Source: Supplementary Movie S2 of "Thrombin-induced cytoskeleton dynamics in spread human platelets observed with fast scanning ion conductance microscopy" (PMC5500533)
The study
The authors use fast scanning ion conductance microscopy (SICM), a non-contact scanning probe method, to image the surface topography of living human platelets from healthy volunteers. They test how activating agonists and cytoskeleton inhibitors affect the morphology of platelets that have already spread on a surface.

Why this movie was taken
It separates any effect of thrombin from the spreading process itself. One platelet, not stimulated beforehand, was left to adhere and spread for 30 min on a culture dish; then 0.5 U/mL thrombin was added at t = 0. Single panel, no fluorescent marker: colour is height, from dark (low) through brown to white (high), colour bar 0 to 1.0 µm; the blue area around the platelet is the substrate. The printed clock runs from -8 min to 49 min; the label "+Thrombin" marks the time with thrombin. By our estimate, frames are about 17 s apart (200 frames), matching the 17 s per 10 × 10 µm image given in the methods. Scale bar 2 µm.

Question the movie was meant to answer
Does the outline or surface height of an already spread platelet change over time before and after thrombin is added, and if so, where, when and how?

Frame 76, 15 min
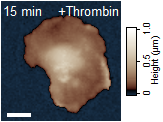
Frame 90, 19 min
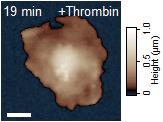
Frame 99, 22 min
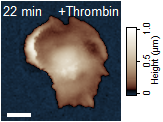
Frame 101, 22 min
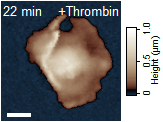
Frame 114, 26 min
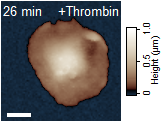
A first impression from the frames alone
Raised ruffles travel sideways along the margin of a spread platelet and reverse direction on the same stretch. Seen: a localized raised rim shifts along the margin by several micrometres in one to two minutes (14-17 min, right margin to lower-left edge; 21-22 min, lower-left edge up round the left lobe). On the right side it climbs at 27-28, descends at 29-30, climbs at 45-46 and descends by 48 min. No such travelling rims appear in the 8 min before thrombin. Established: lateral actin or protrusion waves occur in larger spreading cells. Inference: platelet margins behave as an excitable medium coupling adhesion loss and actin assembly, with thrombin moving it above threshold. Motion in both directions argues against a scan-order artefact or a fixed rotation.

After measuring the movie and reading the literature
Edge ruffles circle a platelet and turn back
After thrombin, raised ruffles run sideways along the edge of one already spread platelet in both directions and at least twice turn back on the same stretch, and the source paper itself reports, tracks and pictures this in the same platelet.

What could not be shown comes first. The proposed mechanism, an excitable margin coupling adhesion loss to actin assembly, cannot be tested here: the movie holds height only, and the one possible wave encounter was unreadable. No movie shows a thrombin-free addition to a spread platelet. Directed travel, well supported in this platelet, passed the same strict test in only one of nine other thrombin-treated panels.

In this one platelet the description holds. For eight minutes before thrombin the margin was almost still: height varied by 9 nm and no rim was tracked. Afterwards raised rims ran along it. All six named episodes are visible in consecutive frames, including two reversals on the right side, at 27-30 and 45-48 min. An automatic tracker found 34 tracks against about 6 in shuffled data; 13 were long, five counter-clockwise and eight clockwise. With step directions randomised, net travel still exceeded chance, p = 0.0005. Against this, a simpler lag test was not significant in any window, the tracker joined neither reversal into one track, and its median speed was 29 nm/s, below the published 50. Each reversal may therefore be one wave turning or two in succession.

Elsewhere, persistent ruffle tracks exceed shuffling in six of nine thrombin panels, and none occur in the one unstimulated platelet, late after cytochalasin D or EHNA, or after fixation. A travelling lobe is clear by eye in Movie S3a at 4 s per frame.

The paper already contains this. It says that the waves move along the edge, have no preferred direction and sporadically change direction. Figure 2a plots the traces for this platelet. Supplementary Figure 2 shows two of its waves being tracked at 17-19 min. Supplementary Figure 1c is a strip called a wave changing direction, from 28:06 to 30:04, matching one of the two reversals. Supplementary Figure 3 maps the activity to the margin, and Supplementary Figure 4 shows waves on four other substrates after thrombin.

On cause, the paper reports reduced activity with actin and dynein inhibitors, seven platelets each, and no significant effect of blocking myosin or ROCK, with the mechanism left open. The nearest other paper opened describes fibroblast dorsal ruffles that travel laterally, annihilate and reverse near boundaries as an active medium. What remains new is a second reversal and an untested idea; one reversal turned at the top spike and one on open margin, so no fixed reflector is supported.

Verdict: real in this platelet, already in the source paper, mechanism undecided.

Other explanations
Scan-order or drift artefact (under 2%): a fixed raster cannot give both directions on one stretch; margin is quiet before thrombin and after fixation.
Independent standing ruffles that look like travel: about 3% for this movie (p 0.0005), but not excluded by my tests in 8 of 9 other thrombin panels.
Each 'reversal' is two separate waves, one dying and one starting (about 30%): the tracker did not link them and 17 s frames are coarse; for 117-128 the authors' strip keeps one arrow throughout.
Excitable medium coupling adhesion loss to actin assembly, raised over threshold by thrombin (about 30%): untested. No adhesion or actin channel, no refractory period, and the one possible collision was unreadable.
Dynein contribution (about 30%): paper finds activity reduced by ciliobrevin D and EHNA, mechanism unclear.
Elapsed time, not thrombin (about 5%): S1a quiet, but only to 30 min and one platelet; solvent controls in Fig. 4 are on platelets already given thrombin.

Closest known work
PMC5500533 (source, opened): same waves, same platelet, same reversal at 28-30 min. Left over: a second reversal (45-48 min) not singled out in the figures I saw, and the untested excitable-medium idea.
PMC4289068 (opened in passages): fibroblast circular dorsal ruffles travel laterally, annihilate or survive collisions, reverse near boundaries, and are described as an active medium. Differs: dorsal ruffles in large cells, about 0.1-0.2 µm/s.
PMC3206032 (abstract only): integrin-engaging ventral actin waves.
PMC5481797 and PMC3080874 (abstracts only): models of ruffle waves.

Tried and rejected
Lag-1 asymmetry of the kymograph: no significant window. Frame shuffling alone also destroys standing ruffles, so it was supplemented by the sign-randomised test, which narrowed the repeat claim from 'all movies agree' to 1 of 9 panels. Edge radius near 95° is corrupted by the '+Thrombin' label and was not used. Collision at frames 145-160: unreadable. S1b frames 65-69 repeat, so frames before 64 were used. Searches for lateral edge waves gave no closer platelet report.

